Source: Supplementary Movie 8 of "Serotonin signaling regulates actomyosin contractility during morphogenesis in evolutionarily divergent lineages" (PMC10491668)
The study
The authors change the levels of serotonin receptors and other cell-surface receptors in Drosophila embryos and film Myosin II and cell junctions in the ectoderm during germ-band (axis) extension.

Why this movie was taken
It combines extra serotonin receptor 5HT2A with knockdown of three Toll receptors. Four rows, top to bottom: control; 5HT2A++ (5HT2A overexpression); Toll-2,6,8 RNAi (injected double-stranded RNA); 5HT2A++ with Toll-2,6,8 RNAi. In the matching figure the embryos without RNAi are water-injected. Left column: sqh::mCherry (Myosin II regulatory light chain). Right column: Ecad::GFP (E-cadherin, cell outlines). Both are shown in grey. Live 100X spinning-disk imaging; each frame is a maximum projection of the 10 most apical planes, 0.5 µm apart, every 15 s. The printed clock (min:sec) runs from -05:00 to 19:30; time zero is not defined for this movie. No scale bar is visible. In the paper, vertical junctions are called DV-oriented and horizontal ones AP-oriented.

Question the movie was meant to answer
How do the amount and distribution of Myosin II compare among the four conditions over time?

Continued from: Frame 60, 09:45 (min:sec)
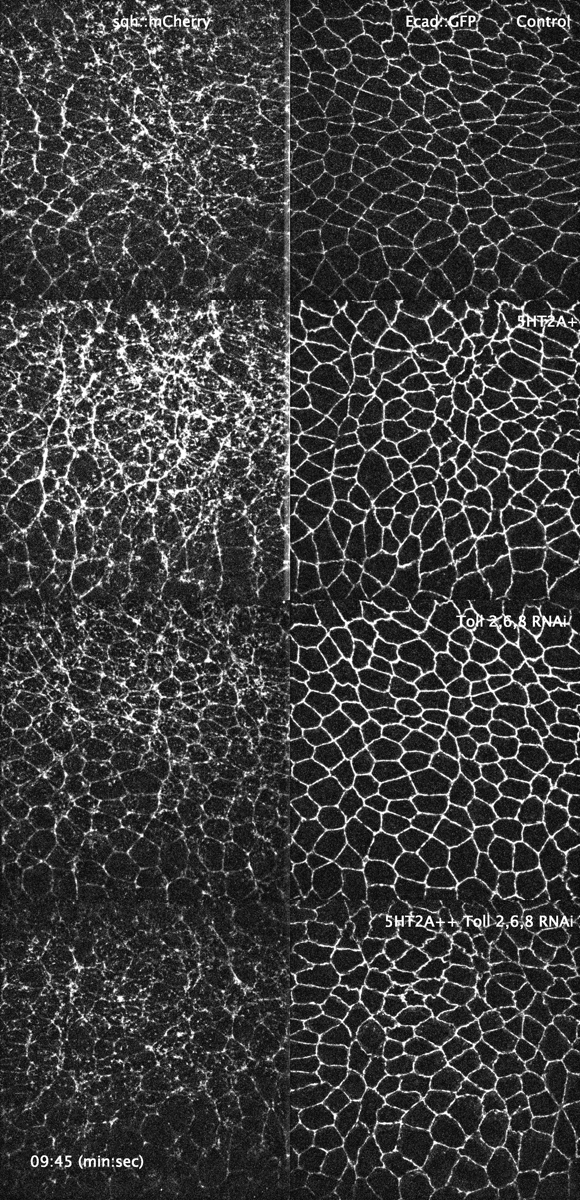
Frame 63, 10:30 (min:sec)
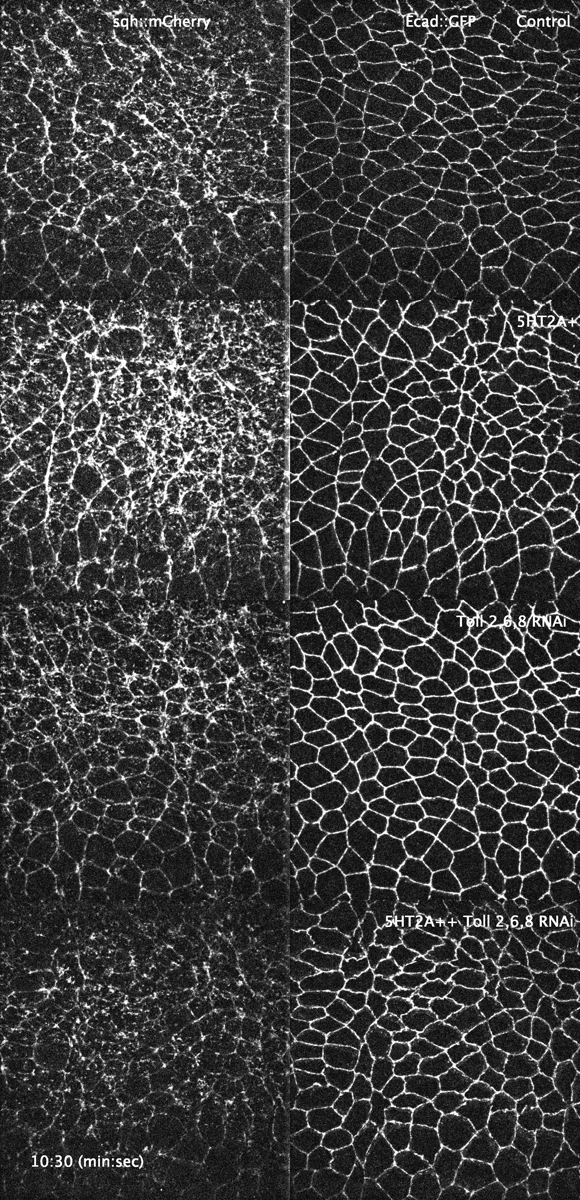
In the 5HT2A++ ectoderm, a second kind of quiet apex appears, showing that strong junctional Myosin II need not be DV-oriented. Over the last 30 s, a cell at the edge of the strong zone away from the elongated cells clears its medial-apical Myosin II and opens, while bright lines form along its AP-oriented borders. This could be a relaxed apex stretched by contracting neighbours or early mitotic rounding; no division is visible. The large cell beside the main cable has another weak medial pulse, peaking near 10:15, as its apex shrinks by about 15%, then clears again. The longest DV-oriented cable persists, whereas the star-like foci merge into dense, changing medial clusters.

Between 05:00 and 10:00, 5HT2A++ cells lose 11 of 191 tracked contacts and control cells 7 of 90, against 5 of 169 in Toll-2,6,8 RNAi; the combined sheet, now also AP-elongated, loses 9 of 138. Toll-2,6,8 RNAi cells let their DV-oriented boundary dim to about 1.3 times other junctions and regain outlines in many orientations. Control cells keep oblique lines among puncta. Cells of the combined condition disperse clusters into scattered puncta but keep a DV-oriented boundary at about 1.5 times other junctions; Myosin II remains far below 5HT2A++ alone.

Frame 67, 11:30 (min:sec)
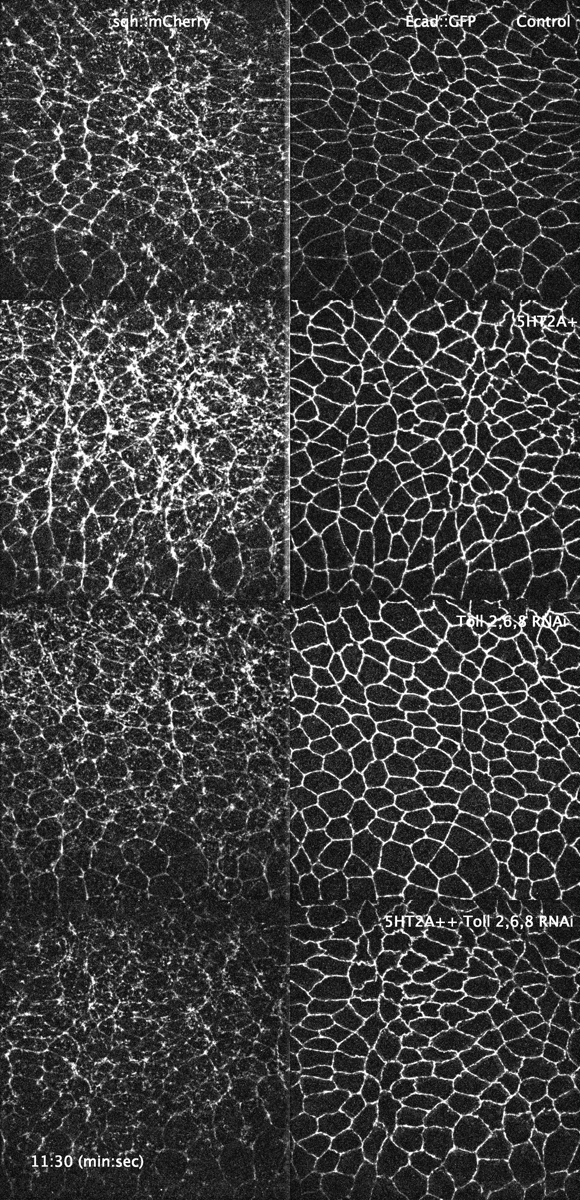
In the 5HT2A++ ectoderm, cells redistribute medial-apical Myosin II into coarser junctional outlines and a few dense foci. By about 30–45 s, more apices look sparse, and DV-oriented lines sharpen beyond the main cable, including one running from the strong zone between the elongated cells. The main cable persists. The large cell beside it relaxes slightly after its last pulse, then in the last 15 s clusters return to its apex while a neighbouring apex stays open. Followed by its E-cadherin outline, it is one cell that pulses repeatedly and does not divide. The quiet cell at the opposite edge becomes angular as its bright AP-oriented borders weaken, so that ring was transient.

Toll-2,6,8 RNAi cells lose some junctional Myosin II to finer puncta, mostly from AP-oriented junctions, while their DV-oriented boundary recovers to over 1.4 times other junctions. Control cells retain DV-oriented lines and gather some puncta into clearer junctional strands. Cells of the combined condition remain dim, still without the 5HT2A++ level, but keep an enriched DV-oriented boundary as they become more AP-elongated.

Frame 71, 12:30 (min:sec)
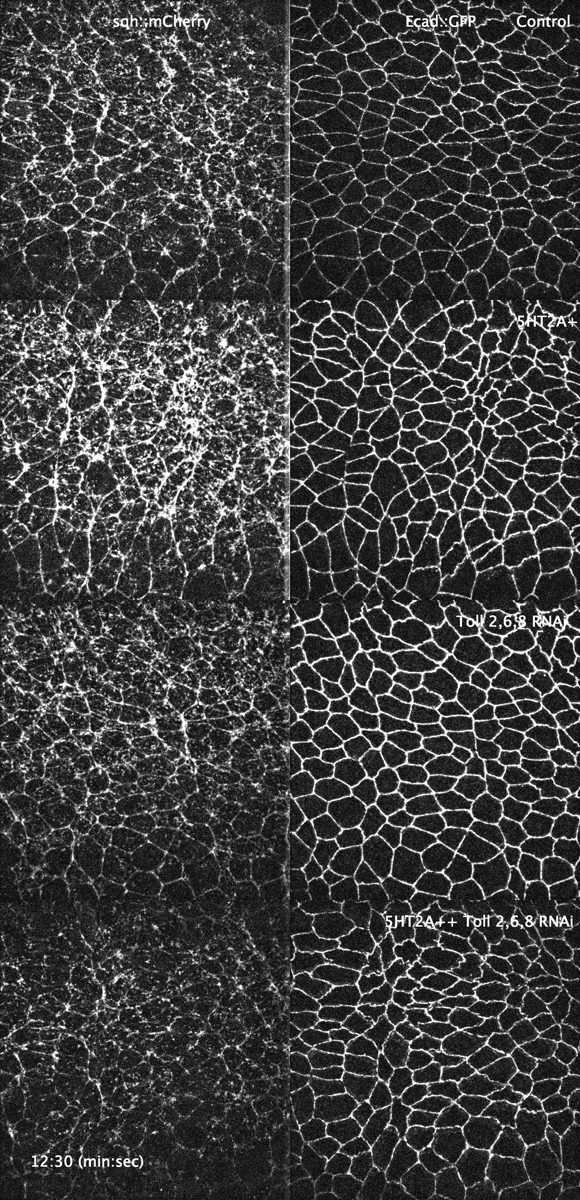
In the 5HT2A++ ectoderm, the main cable breaks locally in both Myosin II and E-cadherin. It stays continuous for most of the minute; then, by 12:30, Myosin II splits into bright segments joined by thinner stretches, and E-cadherin fades at the same place, opening a gap along a border shared by several cells. Neighbouring outlines stay sharp, so whole-field focus does not explain it. The junction may be failing under high tension or being drawn below the imaged planes. Elsewhere DV-oriented lines between elongated cells lengthen and brighten within about 30 s, even where adjacent apices hold little medial Myosin II. The large cell beside the cable partly loses its medial pool again and widens, while cells farther along AP concentrate theirs into a dense, DV-elongated band of clusters. Medial activity is therefore regulated locally, even with excess receptor.

Toll-2,6,8 RNAi cells keep their DV-oriented boundary at about 1.5 times other junctions, then recover Myosin II on junctions of many orientations. Control cells pass through a more punctate phase before DV-oriented lines sharpen again. Cells of the combined condition, now strongly AP-elongated, strengthen a DV-oriented line several cells long to nearly 1.9 times other junctions, though it remains far dimmer than 5HT2A++ lines.

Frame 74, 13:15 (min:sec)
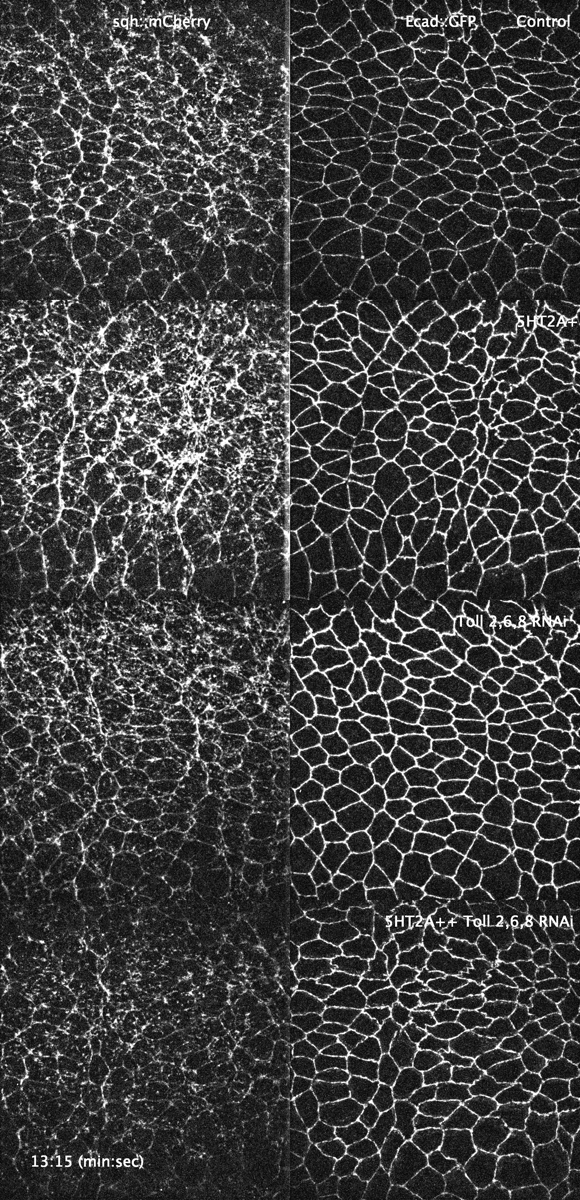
In the 5HT2A++ ectoderm, cells reseal the broken cable. The E-cadherin gap is widest near 12:45, narrows by 13:00 and closes by 13:15, as Myosin II segments rejoin into a continuous line several cells long. Repair within about 45 s suggests that adhesion and contractile linkage are restored together, though which comes first cannot be resolved. In the dense band of clusters, two nearly parallel Myosin II lines linked by fine strands converge on a bright focus, then become one thick line continuous with a junctional line between the elongated cells. The narrow apex between them is probably being squeezed by medial and junctional contraction together, although a completed neighbour exchange is not evident at this spot. Beside the rejoined cable, some apices stay open with little medial Myosin II.

Toll-2,6,8 RNAi cells shift from clear outlines to a finer apical mesh, while the same DV-oriented boundary remains enriched and E-cadherin is unchanged. Control cells brighten in apical clusters, then sharpen DV-oriented lines again. Cells of the combined condition keep their DV-oriented line at about 1.7–1.8 times other junctions among sparse puncta, still at low absolute level.

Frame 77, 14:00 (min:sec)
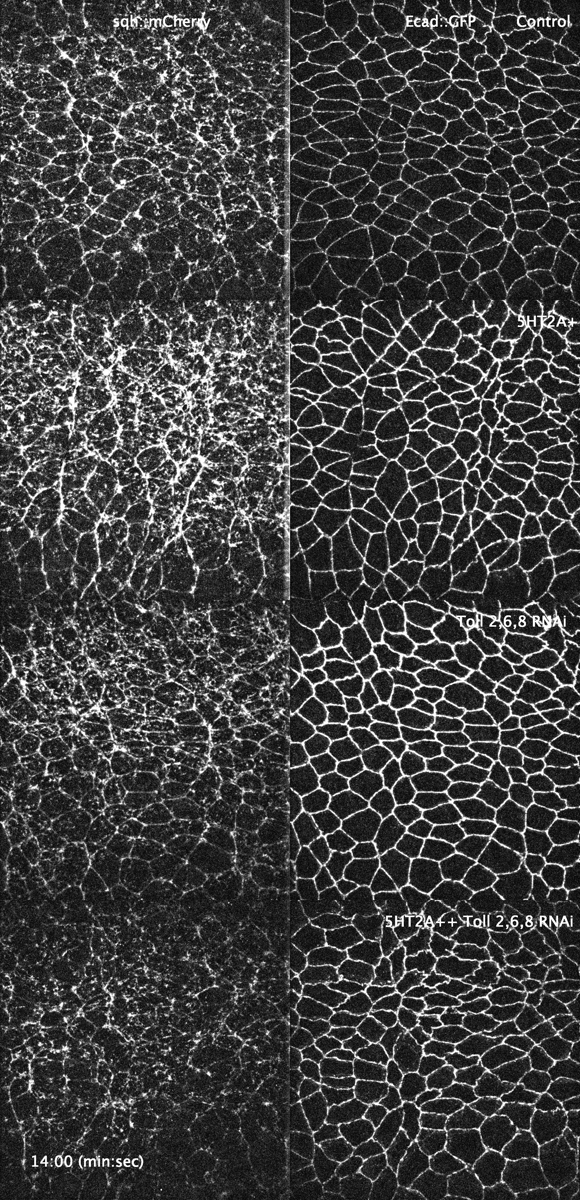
In the 5HT2A++ ectoderm, cells keep DV-oriented Myosin II cables under renewal as the dense band relaxes. The thick line formed by convergence thins over about 30 s into slimmer strands, some running obliquely between the elongated cells, so that squeeze was probably a short contractile peak rather than a completed junction collapse. The main cable persists but is thinner, and by 14:00 E-cadherin weakens again along the part that had resealed, so this border remains fragile. Several parallel DV-oriented lines now cross the strong zone.

Toll-2,6,8 RNAi cells first hold a fine mesh, then gather brighter apical clusters across the strong zone in the last 15–30 s, with E-cadherin unchanged. This looks like renewed medial activity, while the DV-oriented boundary stays enriched. The sheet as a whole is now AP-elongated: these cells stretch while hardly changing neighbours.

Control cells keep a few DV-oriented to oblique lines among puncta. Cells of the combined condition reshuffle clusters elsewhere but keep their multicellular DV-oriented line, at nearly 1.7 times other junctions, still low overall.

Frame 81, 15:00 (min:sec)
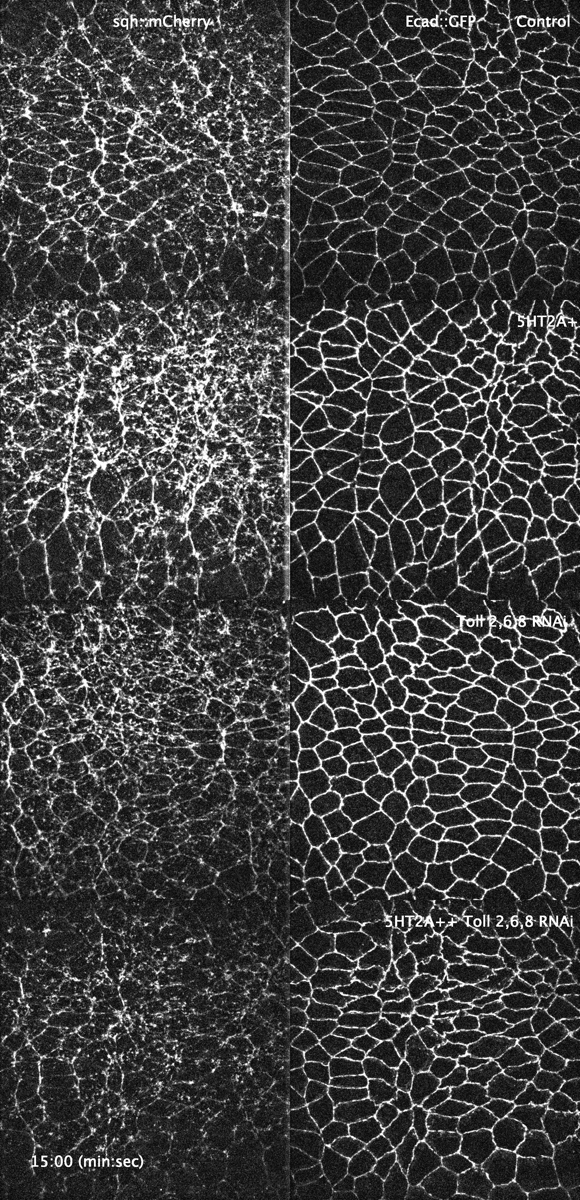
In the 5HT2A++ ectoderm, cells strengthen one DV-oriented cable while another breaks down. The main cable opens a second E-cadherin gap at 14:15, which closes by 14:30; Myosin II segments then join into a bright line that becomes nearly straight, probably because the relinked junctions share tension. The line left by the earlier squeeze instead fragments into clusters, and the oblique strands between elongated cells become punctate. Beside the straight cable, two quiet apices are stacked along DV. The lower is the large pulsing cell, now expanded by more than a tenth as its medial Myosin II falls. An AP-oriented Myosin II bridge between them brightens and condenses into a compact focus within 30–45 s, suggesting local contraction at their shared border, outside the main DV polarity.

Control cells sharpen DV-oriented and oblique junctional lines without brighter E-cadherin, so focus is unlikely to explain this. Toll-2,6,8 RNAi cells disperse their clusters into a mesh and junctional outlines, keeping the DV-oriented boundary. Cells of the combined condition keep their DV-oriented line and raise it to about 1.8 times other junctions; over the movie so far their Myosin II has slowly increased, roughly in step with E-cadherin, but remains far below 5HT2A++.

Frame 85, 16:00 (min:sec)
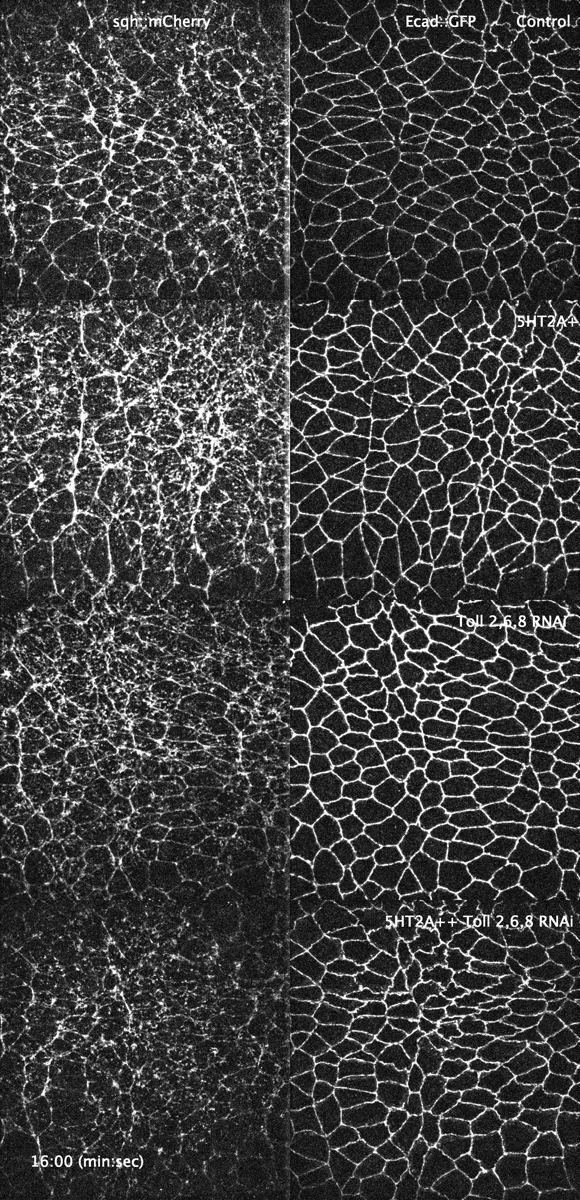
In the 5HT2A++ ectoderm, cells reinforce the straight DV-oriented cable while its surroundings change. E-cadherin briefly weakens on it once more at 15:30 and recovers within 15–30 s; the cable then extends into a nearly continuous Myosin II line many cells long, with a bright focus where it meets the elongated cells. Renewed Myosin II recruitment under shared tension probably explains this. The other former cable stays a patchy band of clusters, so cable stability remains local.

Toll-2,6,8 RNAi cells lose brightness from many junctions to a fine mesh, and their long-lived DV-oriented line begins to fade, from about 1.45 to 1.25 times other junctions. E-cadherin shows that it lies along the aligned ends of stacked, AP-elongated cells, a nearly straight boundary that persists all minute.

Control cells shift from long oblique lines toward apical puncta and a few brighter junctional foci. Cells of the combined condition strengthen their DV-oriented line to about 1.9 times other junctions, the clearest so far, and show a second one nearby. Polarity along selected boundaries is therefore well maintained although Myosin II as a whole remains low.

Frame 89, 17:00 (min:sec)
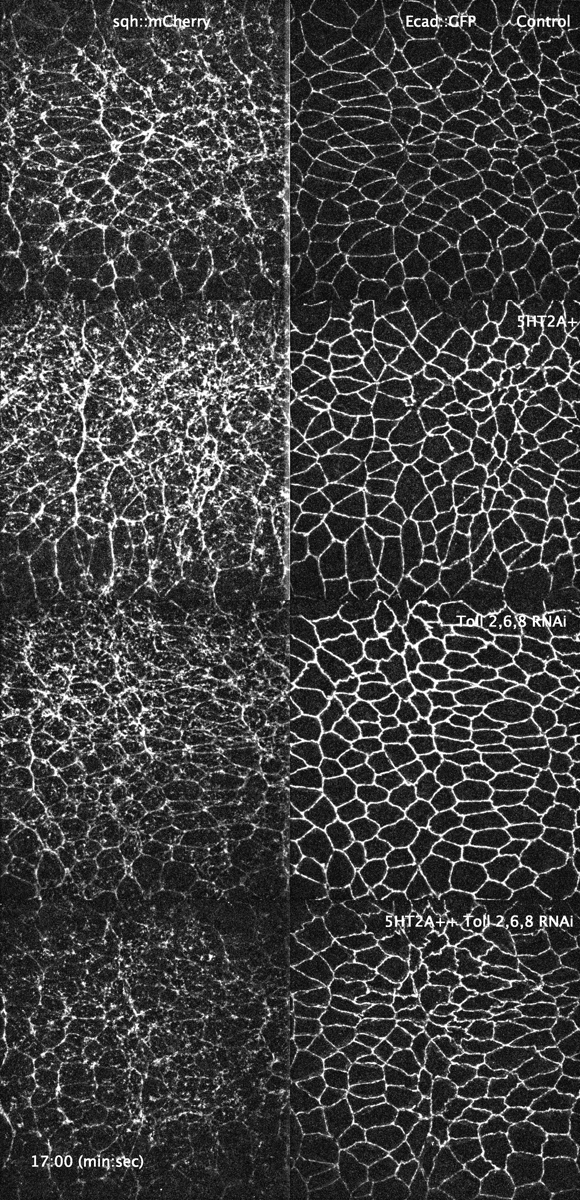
In the 5HT2A++ ectoderm, cells renew medial-apical Myosin II while keeping the DV-oriented cable. Dense clusters fill more apices across the strong zone, so the cable stands out less and bends slightly, but it remains traceable over many cells. Several parallel DV-oriented lines also persist between the elongated cells. Excess receptor thus continues to feed both contractile pools, with medial pulses probably varying faster than linked junctions.

Toll-2,6,8 RNAi cells lose most of their DV-oriented Myosin II line within about 30–45 s, until it is hardly brighter than other junctions, yet the stacked ends of the AP-elongated cells stay aligned as the tissue drifts along AP. The boundary's geometry therefore does not by itself sustain Myosin II there. Elsewhere, medial clusters and junctional outlines re-form in the strong zone.

Control cells convert puncta into clearer strands radiating from a bright focus, running AP, obliquely and DV, and their DV bias weakens: DV-oriented junctions are now only about 1.2 times as bright as AP-oriented ones. Cells of the combined condition reshuffle sparse puncta but keep their multicellular DV-oriented line at more than 1.8 times other junctions, while overall Myosin II stays low despite clear E-cadherin.

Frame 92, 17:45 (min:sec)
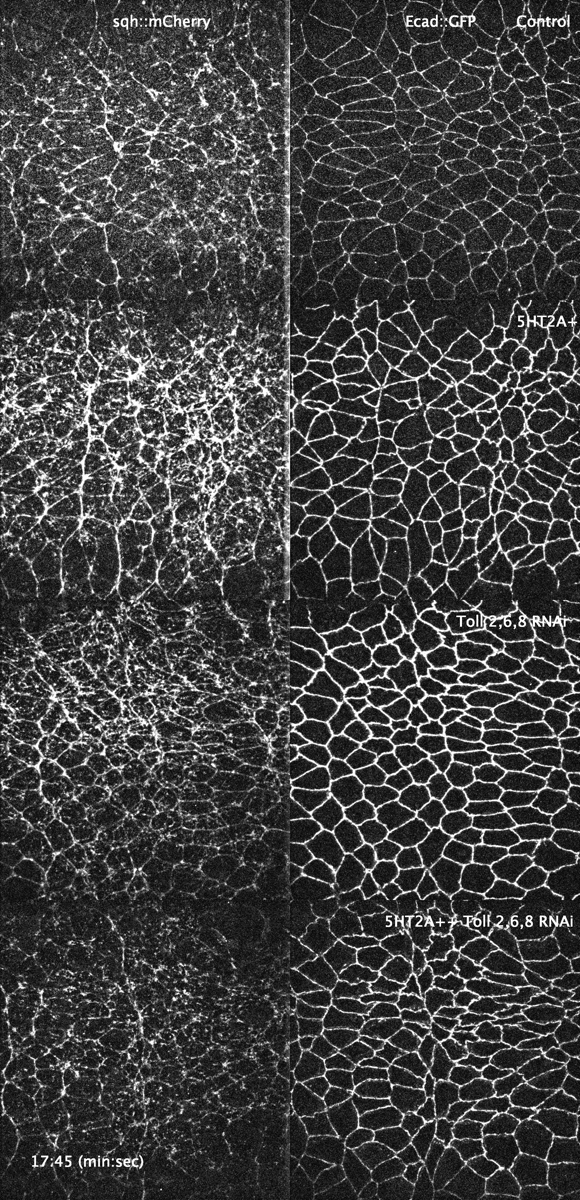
In the 5HT2A++ ectoderm, cells near the main cable let part of their medial-apical Myosin II fall while keeping the junctional pool, so clearer apices open beside a DV-oriented cable that stays continuous. At the cable's end, Myosin II on an oblique border becomes clearer, linking it to a strong line between elongated cells; linked junctions could share tension this way. The neighbouring patchy band gathers into a thicker DV-oriented line by about 30 s, then partly breaks into clusters. Farther into the strong zone, another dense medial focus builds and persists, so medial activity is shifting rather than stopping.

In the combined condition, cells maintain their long-lived DV-oriented line along a nearly straight E-cadherin boundary, and it now looks beaded and longer. Multicellular polarity thus persists for minutes even though Myosin II remains low.

Toll-2,6,8 RNAi cells assemble a star-like cluster within 15 s, then disperse it into mesh and oblique strands. Control cells keep their bright focus; their dimming accompanies weaker E-cadherin and haze, so focus probably explains it.

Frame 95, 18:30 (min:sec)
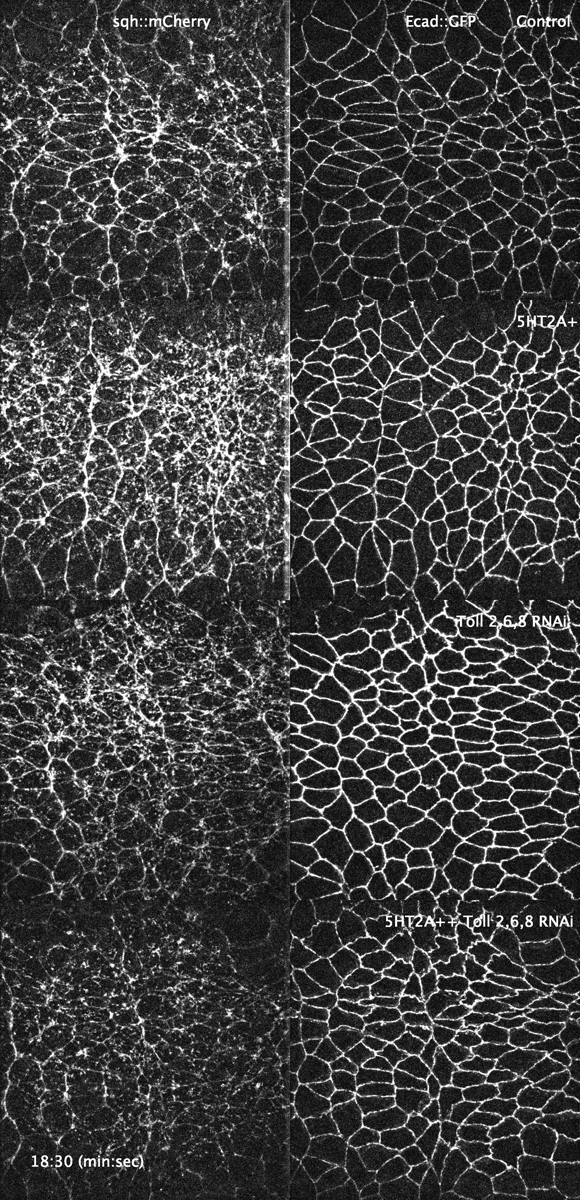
In the 5HT2A++ ectoderm, cells shift their densest medial-apical Myosin II activity along AP while keeping the main DV-oriented cable. The dense focus beside the cable peaks within about 15 s, then disperses into fine clusters. Farther along AP, clusters gather into a broad, DV-elongated band, probably a group of neighbouring cells contracting at overlapping times. The cable stays traceable over many cells throughout, again outlasting the medial assemblies around it.

In the combined condition, the beaded DV-oriented line becomes patchier in places but the boundary as a whole stays about 1.7 times as bright as other junctions, along a nearly straight E-cadherin line. Multicellular alignment here is dim but durable.

Control cells show strong Myosin II strands and outlines around AP-elongated apices as soon as haze clears, confirming that their last dimming was mainly focus. Their strands run along AP almost as much as along DV. Toll-2,6,8 RNAi cells thin many junctional outlines into a finer mesh, retaining a few clusters and a short DV-oriented line, with E-cadherin unchanged.

